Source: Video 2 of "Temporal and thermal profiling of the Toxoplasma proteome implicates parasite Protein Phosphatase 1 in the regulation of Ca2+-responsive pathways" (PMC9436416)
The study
The authors use phosphoproteomics and thermal proteome profiling to look for Toxoplasma proteins that respond to calcium signals, then follow up individual candidates, including the catalytic subunit of protein phosphatase 1 (PP1).

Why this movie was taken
To follow PP1 in live parasites during a calcium stimulus. T. gondii tachyzoites (RH strain background) carry PP1 tagged at its own gene with mNeonGreen, so the single grey channel shows where PP1 is; brighter means more tagged PP1. It is not a calcium reporter. The parasites had grown for 24 h inside human foreskin fibroblasts, which are not labelled. They were treated with 4 µM A23187, a calcium ionophore, in Ringer's buffer with 1% serum at 37 °C. A companion movie uses zaprinast instead. One panel, fluorescence microscopy; stated interval 2 s. The printed clock runs from 0.0 to 297.9 sec; whether 0.0 is the exact moment of drug addition is not stated. Scale bar 10 µm.

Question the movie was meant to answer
Does the distribution of PP1 in the parasites change after A23187, and what do the parasites do over this time?

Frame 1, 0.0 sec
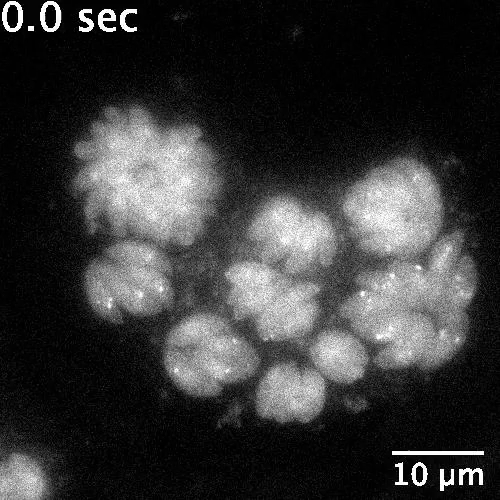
The parasites are still intracellular and at rest, packed into about ten parasitophorous vacuoles, the membrane-bound compartments where *Toxoplasma* tachyzoites divide inside the unlabelled fibroblasts. Each vacuole usually holds the progeny of one invading parasite. The large one with scalloped edges looks like a rosette, in which sisters typically point their apical ends outward and stay joined at the base through a residual body.

In other work, a rise in parasite cytosolic calcium activates kinases such as CDPK1 and CDPK3, triggering microneme secretion and actomyosin motility, so that parasites break out. A23187 forces that rise by carrying calcium across membranes, bypassing upstream cGMP signalling. PP1 removes phosphates from serine and threonine, usually directed by regulatory partners, so a change in its location could change which substrates it reaches.

For now PP1 is mostly diffuse through the parasite bodies, with no consistent enrichment at the parasites' outward ends or edges. Several vacuoles also contain small bright PP1 foci; these could be centrosomal or apical pools or aggregates, and without a second marker I cannot say which. Because the drug may already be present, this is the earliest state filmed rather than a proven unstimulated baseline. No parasite is clearly leaving its vacuole.

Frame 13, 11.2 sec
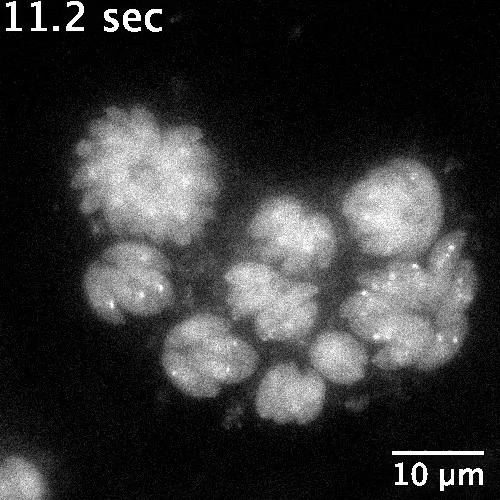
The parasites have not visibly responded yet. Over these 11 seconds every vacuole keeps its outline, the rosette stays intact and no parasite glides or breaks away, so the actomyosin motor is not yet producing visible movement. PP1 also stays diffuse through the parasite bodies, with no gathering at their apical ends or edges. Either cytosolic calcium has not risen far enough or the steps downstream of it are still under way; without a calcium reporter the movie cannot separate these.

The brightest PP1 foci keep nearly the same positions within their parasites while their intensity flickers. That persistence makes them more likely to be attached to a structure, or to be large slow-moving aggregates, than freely drifting particles, although it does not identify them. One focus looks sharper in the elongated parasite at the edge of the foci-rich vacuole, but a slight focus shift could explain this, so I would not call it recruitment.

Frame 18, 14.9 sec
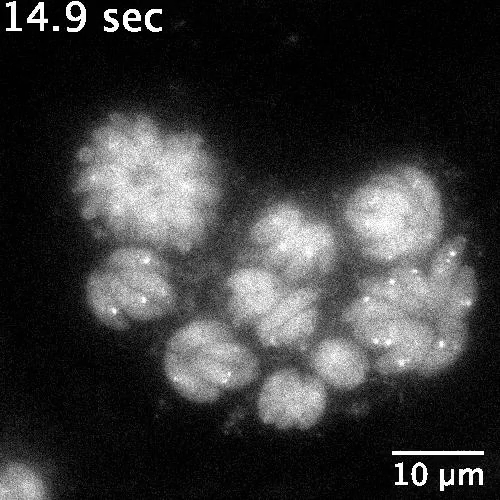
The parasites still show no visible calcium response. All the vacuoles shift together by roughly half a micrometre, which points to drift of the sample or stage rather than gliding, since motile parasites would move independently. Sisters stay packed together, the rosette holds and no vacuole opens. PP1 remains diffuse, with no consistent build-up at parasite ends or edges. The clearer boundaries between sisters in the central vacuole probably reflect a small focus change.

The PP1 foci are less uniform than my last note implied. Several persist once the shared shift is allowed for, but in the vacuole below the rosette one bright focus disappears and another appears in a different part of the vacuole. New foci also show up at the edges of the foci-rich vacuole. They could be entering and leaving the focal plane, or some could be mobile. Because foci are both lost and gained, without a common position in the parasites, this is not evidence of calcium-driven recruitment.

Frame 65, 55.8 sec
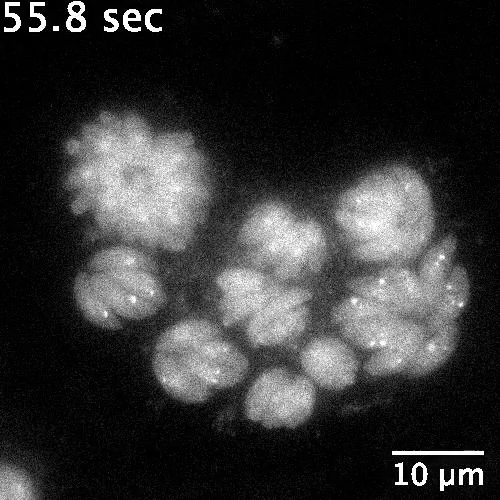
The parasites may be starting to loosen from one another, but none is leaving. The elongated parasites along one side of the foci-rich vacuole become better separated, with darker gaps between them. Individual ends stand out more at the rosette's rim, and the central vacuole's rounded lobe becomes more angular. These changes build up gradually over about 40 seconds. Early calcium-triggered shape change or motor activity within intact vacuoles could produce them, but so could a slow focus shift, because the whole field keeps drifting. No parasite glides independently.

PP1 remains mainly diffuse, without an apical cap or a rim around the parasites. Several foci in the foci-rich vacuole, including a close pair, stay with their parasites throughout, which favours anchored structures or slow aggregates. Others fade or appear, as in the vacuole below the rosette, so there is still no consistent PP1 relocalisation.

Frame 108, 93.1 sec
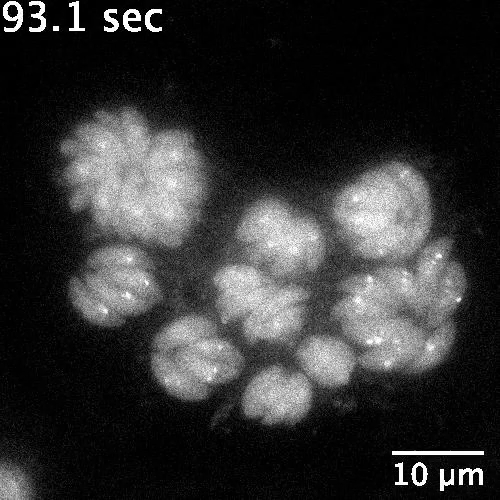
The parasites are still inside their vacuoles, but sisters are becoming easier to tell apart in several of them. In the rosette, dark clefts now begin to run inward between neighbours, while the PP1-poor spot at its centre stays about as dark, relative to the bodies around it, as it was at the start. In the foci-rich vacuole, a gap deepens between the main group and the parasites along its outer side. This would fit early loosening, probably through small calcium-driven shape changes or motor activity. It is not proof, because features sharpen in some places and blur in others, as a shift in focus or height would produce. The vacuoles keep their overall outlines apart from the shared drift, and no parasite glides out, so egress has not begun.

PP1 remains mainly diffuse, without a consistent apical cap or rim. The close pair of foci persists, with the spots at times appearing joined, while a focus at the opposite side of that vacuole dims. Such opposing changes do not show a common move of PP1 to one site.

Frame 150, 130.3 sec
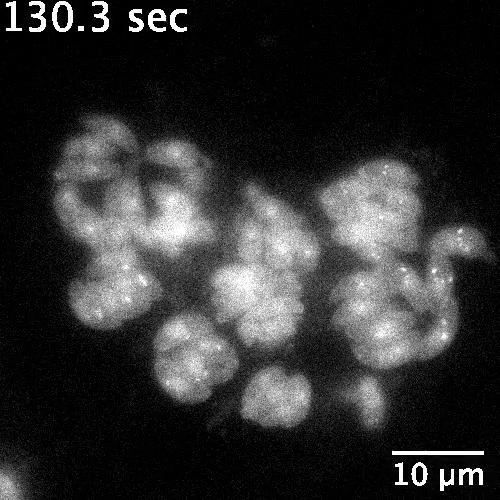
The parasites have switched on motility, and egress has begun. From about 104 seconds the still intact rosette remodels: the separate knobs at its rim merge into a smoother outline, one side pushes outward, and clefts deepen between spindle-shaped sisters, although focus may contribute. The small rounded vacuole beside the foci-rich one turns lopsided by 119.2 and has burst into splayed parasites by 122.9. One parasite stands outside the rosette by 126.6, and by 130.3 the rosette has broken into curved parasites and an elongated one bends out of the foci-rich vacuole. Several neighbours stay compact, so vacuoles respond at different times. The long lag and abrupt break-up suggest a threshold: calcium-dependent kinases probably drive microneme secretion, whose perforin PLP1 is known to permeabilise the vacuole membrane (PMC6294395), while actomyosin motors power movement. Neither membrane nor calcium is visible here.

PP1 stays largely diffuse, and some moving parasites carry foci. In the companion zaprinast film PP1 gathers into bright lines between sisters and at their outward ends tens of seconds before the vacuole opens. Here the boundaries become mainly darker, with no matching build-up, although stacked parasites and shifting focus could hide a weaker one.

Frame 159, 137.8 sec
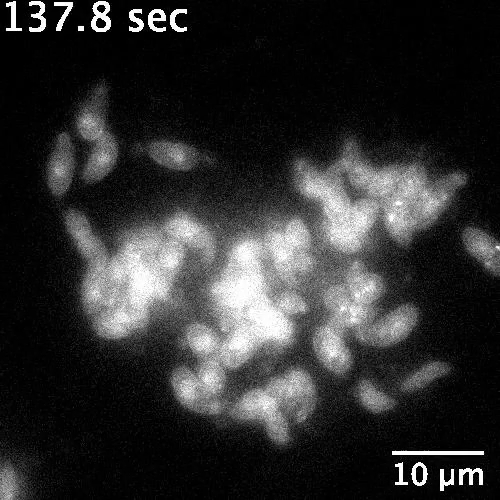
Egress now spreads across almost every vacuole in the field. Within about 4 seconds the round vacuole below the rosette splits into lobes and the small one beside it loses its compact shape; by 137.8 both have parasites splaying out, and the compact upper vacuole has opened into pointed, outward-facing bodies. The rosette's upper parasites have separated into spindle-shaped individuals, while others crowd toward the vacuole below. The parasite that bent out of the foci-rich vacuole is now free, having moved several micrometres. After a two-minute lag, such clustered opening fits a shared calcium threshold being crossed. Damage to a shared host cell could also help, since in other work loss of host potassium promotes egress.

PP1 shows no consistent apical cap in the separated parasites. Several are brighter at mid-body, perhaps from nuclear PP1 or simply greater thickness there. Foci travel with some parasites, including the freed one. The central clump's extra brightness probably reflects parasites overlapping, rather than new PP1.

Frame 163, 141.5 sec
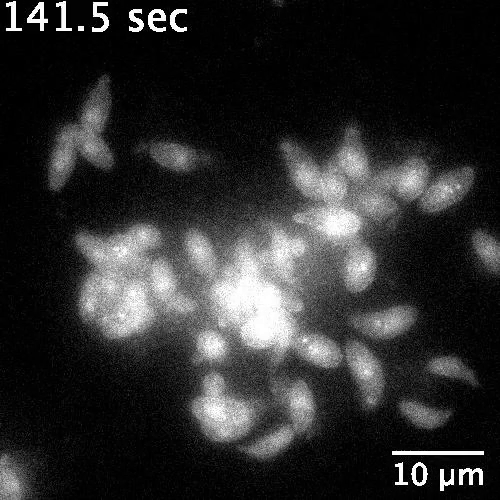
The parasites are now dispersing as individual, motile cells, so the response has moved from vacuoles opening to active escape. In under 4 seconds the foci-rich group almost empties, and the vacuole that had just opened into pointed bodies resolves into separate spindles. If I match neighbours correctly, the outermost parasites travel about 3–6 µm, roughly 1–1.5 µm/s, within the gliding range reported for tachyzoites. Some bend into crescents, as expected if actomyosin motors are pulling against adhesins released from micronemes. Progress is uneven: one isolated spindle barely moves, the rosette region keeps a rounded clump, and the central pile becomes more crowded, perhaps because parasites still face host barriers or simply overlap.

PP1 remains spread through the separated bodies, often with a mid-body maximum. Foci persist in some parasites, at mid-body or toward one end, but the outer crescents show none clearly. No bright cap dominates either end of the clearly outlined parasites. That is weak evidence against apical PP1, because the thick mid-body outshines the thin ends and many tips lie out of focus.

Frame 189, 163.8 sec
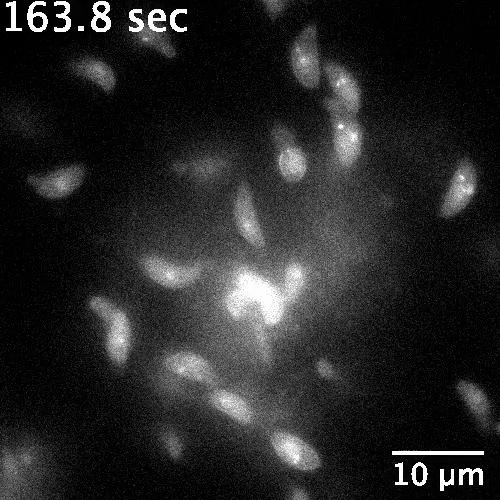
The parasites complete most of their escape in these 22 seconds, and the crowded vacuoles give way to scattered single cells. The rosette's rounded clump opens into a fan of spindles by 148.9 and then empties a few parasites at a time. One leaves as a rounded body with a small lobe ahead of it at 160.1, and is a full spindle about 5–6 µm away by 163.8, close to 1.5 µm/s. This hourglass shape suggests squeezing through a tight opening, probably in host membrane or cytoskeleton, although none is labelled. Two parasites in tandem near the former lower vacuole advance more slowly. The central pile shrinks to a bright arched cluster, supporting overlap as the source of its brightness; those parasites may be delayed or stacked. The isolated spindle blurs out of focus.

PP1 remains diffuse, and several dispersed parasites still carry one or two foci. In well-separated parasites PP1 signal is highest at mid-body and falls to about three quarters of the body average at the ends, so no bright cap dominates. A thin rim at a narrow tip could still be lost in that taper, so this does not rule out local PP1.

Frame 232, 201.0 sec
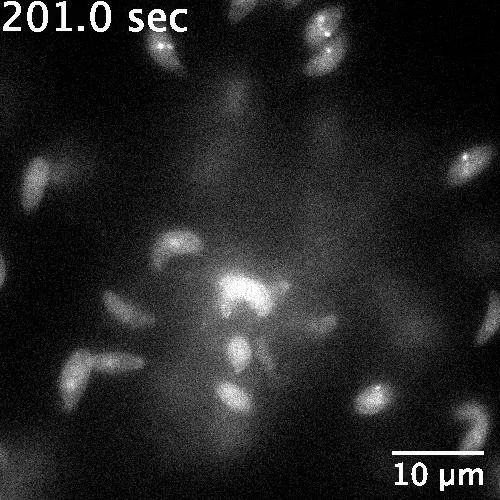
The parasites have passed from mass escape into uneven motility: some glide out of view, while others pause, turn in place or leave late. One parasite emerges from the arched cluster by 175 seconds, advances a few micrometres by 182.4, then stalls beside it; another leaves the opposite arm, covers about 6 µm from 178.7 to 182.4, then stops and blurs. The lone spindle above the cluster stays put until 182.4, bends and moves by 186.2, and is gone by 193.6. A parasite from the lower edge travels about 6 µm in 7 seconds, slows and stops by 182.4. The curved parasite next to the cluster keeps reorienting within a few micrometres, perhaps circular gliding or flexing with poor adhesion. Stop-start gliding probably reflects intermittent motor and adhesin engagement.

PP1 is still mainly diffuse along the bodies, and slow or paused parasites keep bright foci. One parasite rises almost end-on at 171.3, and its PP1 forms a ring about 1.3 µm across, brighter than its centre. PP1 therefore lies preferentially at the edge of that end, perhaps along the pellicle or in cytosol pushed outward by unlabelled organelles. Which end faces the lens is not shown, and without an earlier view of it this is not proof of relocalisation.

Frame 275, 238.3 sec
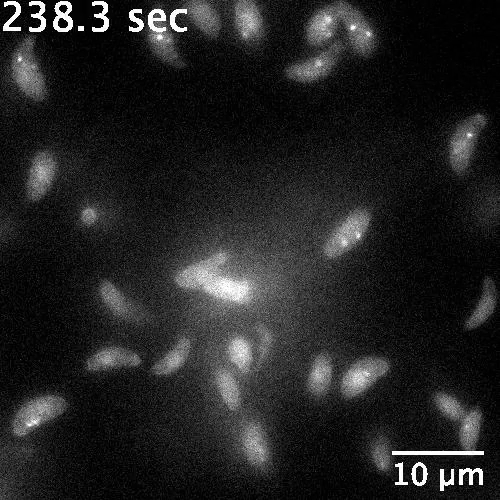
The parasites are now mostly loose in the space around the emptied vacuoles, with short bursts of gliding between long rests. The curved parasite I had flexing in place ends up against the arched cluster by about 212 seconds, and that group then keeps its V shape. A parasite beside it pauses for over 10 seconds, pivots by 230.8 and, if I match it correctly, glides about 6 µm by 238.3. Another arrives from out of focus by 212.2, turns and rests from 223.4. Such pauses fit intermittent motor-adhesin engagement. More parasites are sharp around the periphery as the blurred haze fades, so some have probably settled into the focal plane; this is not new egress.

PP1 stays mostly diffuse, and resting parasites keep one or two foci, but some ends now show a PP1 outline. At 204.8 a tip pointing at the lens is a ring about 0.7 µm across, clearly brighter than its core; at 208.5 the parasite there lies tilted, with a bright rim around its near end. The small round profile at 238.3 has a fainter rim and is probably another upright tip, as in twirling. The rim probably marks the pellicle at the narrow apical end, but polarity is not labelled. Parasites lying flat show little of it.

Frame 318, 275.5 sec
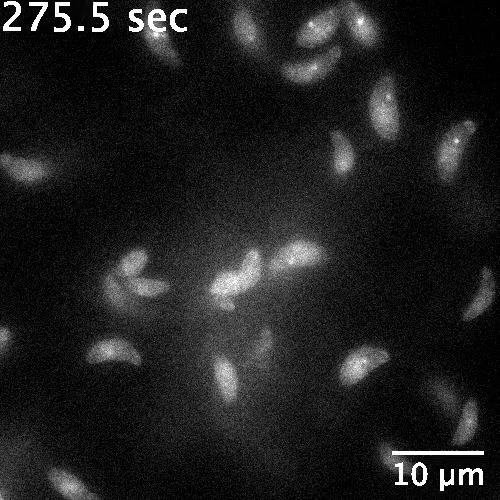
The parasites keep gliding in short bursts between rests, and the arched cluster gives up another member. Its upper arm separates by 249.4 seconds, turns upright, moves about 4 µm from 256.9 to 260.6 and is gone by 268.1. At roughly 1 µm/s it still has gliding power late on, so it was delayed rather than disabled. Three parasites near the site of the former vacuole below the rosette also come together one at a time; this is a chance gathering of egressed cells, not an unopened vacuole. An elongated parasite lies close to where the small round profile was, by 242.0, which supports the end-on reading.

The two-foci parasite creeps and turns toward the cluster, about 6 µm over 37 seconds. Its PP1 foci fade, return together at 256.9, then fade again, more likely through rolling or focus than repeated disassembly. PP1 stays mainly diffuse, yet a peripheral crescent resting from 260.6 to 268.1 has a small knob at one end, brighter than the neck behind it, and at 271.8 the thin lobe beside an upright parasite is outlined by PP1. This supports a local PP1 rim at one end of some released parasites, probably the apical end, which only shows when that end is in focus.

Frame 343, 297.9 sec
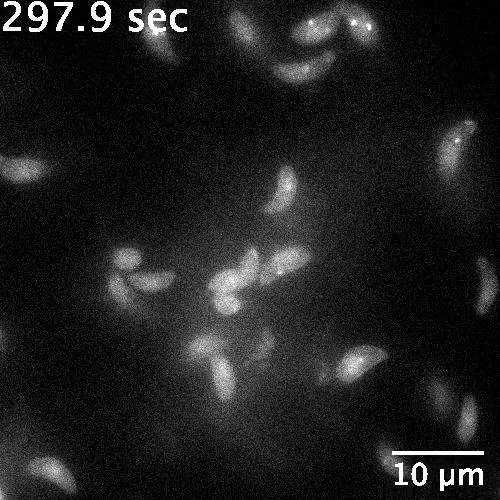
The parasites end the movie still alternating gliding with rest, so the ionophore has not halted motility within five minutes. The slender parasite above the arched cluster is motionless until about 283 seconds, then bends and glides through nearly a half circle, some 8–9 µm in 11 seconds, before stopping again. Its tapered end leads, as expected of the apical end, and this arc resembles the circular gliding known in tachyzoites (PMC3906025). A larger neighbour turns end-on by 279.2 and is gone by 283.0. The crescent beneath the group of three leaves after 283, and may be the blurred body later seen beside another parasite. A rounded profile grows below the arch, probably a parasite tilting or rising into focus.

PP1 shows no distinct cap at that leading end. Two resting peripheral parasites do: their narrow ends, roughly 1–1.5 µm long, are edged by PP1 that is clearly brighter than the tissue just behind, while foci persist farther back. The place and size fit the apical cap of the inner membrane complex (PMC2936552), but no marker confirms it. PP1 is therefore locally enriched at one end of some released parasites; because these tips were never resolved at the start, the movie does not show when that arose.

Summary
*Toxoplasma* tachyzoites divide inside a parasitophorous vacuole and stay there until a rise in calcium triggers escape. In other work, calcium-dependent kinases then drive microneme secretion, which supplies the vacuole-permeabilising perforin PLP1 (PMC6294395) and the adhesins used in gliding, while actomyosin supplies force. A23187 should raise calcium directly, though calcium is not visible here.

The parasites stayed packed in about ten vacuoles from 0 to about 115 s. Small separations between sisters from 55.8 s may have been early loosening or focus drift; the rosette remodelled from about 104 s. The first vacuole opened by 122.9 s, the rosette broke up by 130.3 s, and nearly all vacuoles were opening by 137.8 s. Parasites dispersed from 141.5 s, some at roughly 1–1.5 µm/s, and most had escaped by 163.8 s. A central cluster lingered, releasing members late. By 201.0–297.9 s, freed parasites alternated gliding and turning with rests. PP1 stayed mainly diffuse with foci in some parasites, but several released parasites showed a PP1 rim at one end.

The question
The movie answers the behavioural half clearly: parasites wait about two minutes on the clock (0.0, 55.8), exit nearly together (137.8), then glide intermittently (201.0, 297.9).

It answers the PP1 half only partly. In the companion zaprinast film PP1 visibly gathers between sisters and at their outward ends from about 40 s, before egress; the boundary signal rises by about 60%. The same measure changes by only about 10% here, within what shifting focus could cause, so no comparable move is seen before egress. After egress some ends do carry local PP1: rings in end-on parasites at 171.3 and 204.8, a rimmed end at 208.5, and edged narrow tips at 283–294 s. These are probably apical, but because the tips were not resolved at the start, they show enrichment rather than its timing. The leading end of the parasite gliding after 283 s shows no distinct cap. The time of drug addition is not stated and there is no vehicle control. The mid-body PP1 maximum is not a response to egress, since spots of this kind are already present in rosette parasites; nuclear PP1, reported in other work (PMC11414933), or body thickness could explain it.

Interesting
1. PP1 foci differ between vacuoles: abundant in one, several in the two below the rosette, and few in the rosette (0.0, 55.8). Freed parasites often carry one or two (201.0, 297.9). They might mark centrosomes at different cell-cycle stages, or aggregates. I am confident of the foci, but unsure of the difference because focus varies. Test with centrin and daughter-bud markers in full z-stacks.

2. Most vacuoles open within about 15–20 s after a long lag. In the companion A23187 film of GCaMP parasites, calcium signal climbs over tens of seconds before vacuoles empty, so the lag probably includes a slow calcium rise. Parasites may share a threshold, or early escape may damage a shared host cell and speed the others. The clustering is clear; its cause is not. Test with a calcium sensor beside PP1, a host-permeability dye and PLP1-deficient parasites.

3. Some released parasites have a hollow PP1 rim at one narrow end (204.8, 208.5, 283–294). It could be PP1 at the apical pellicle, or cytosol squeezed around unlabelled secretory organelles. I am confident of the rim, moderately of the apical reading, and unsure that calcium caused it. Test with an apical cap marker and untagged mNeonGreen, imaging tips in z-stacks before and after the drug.

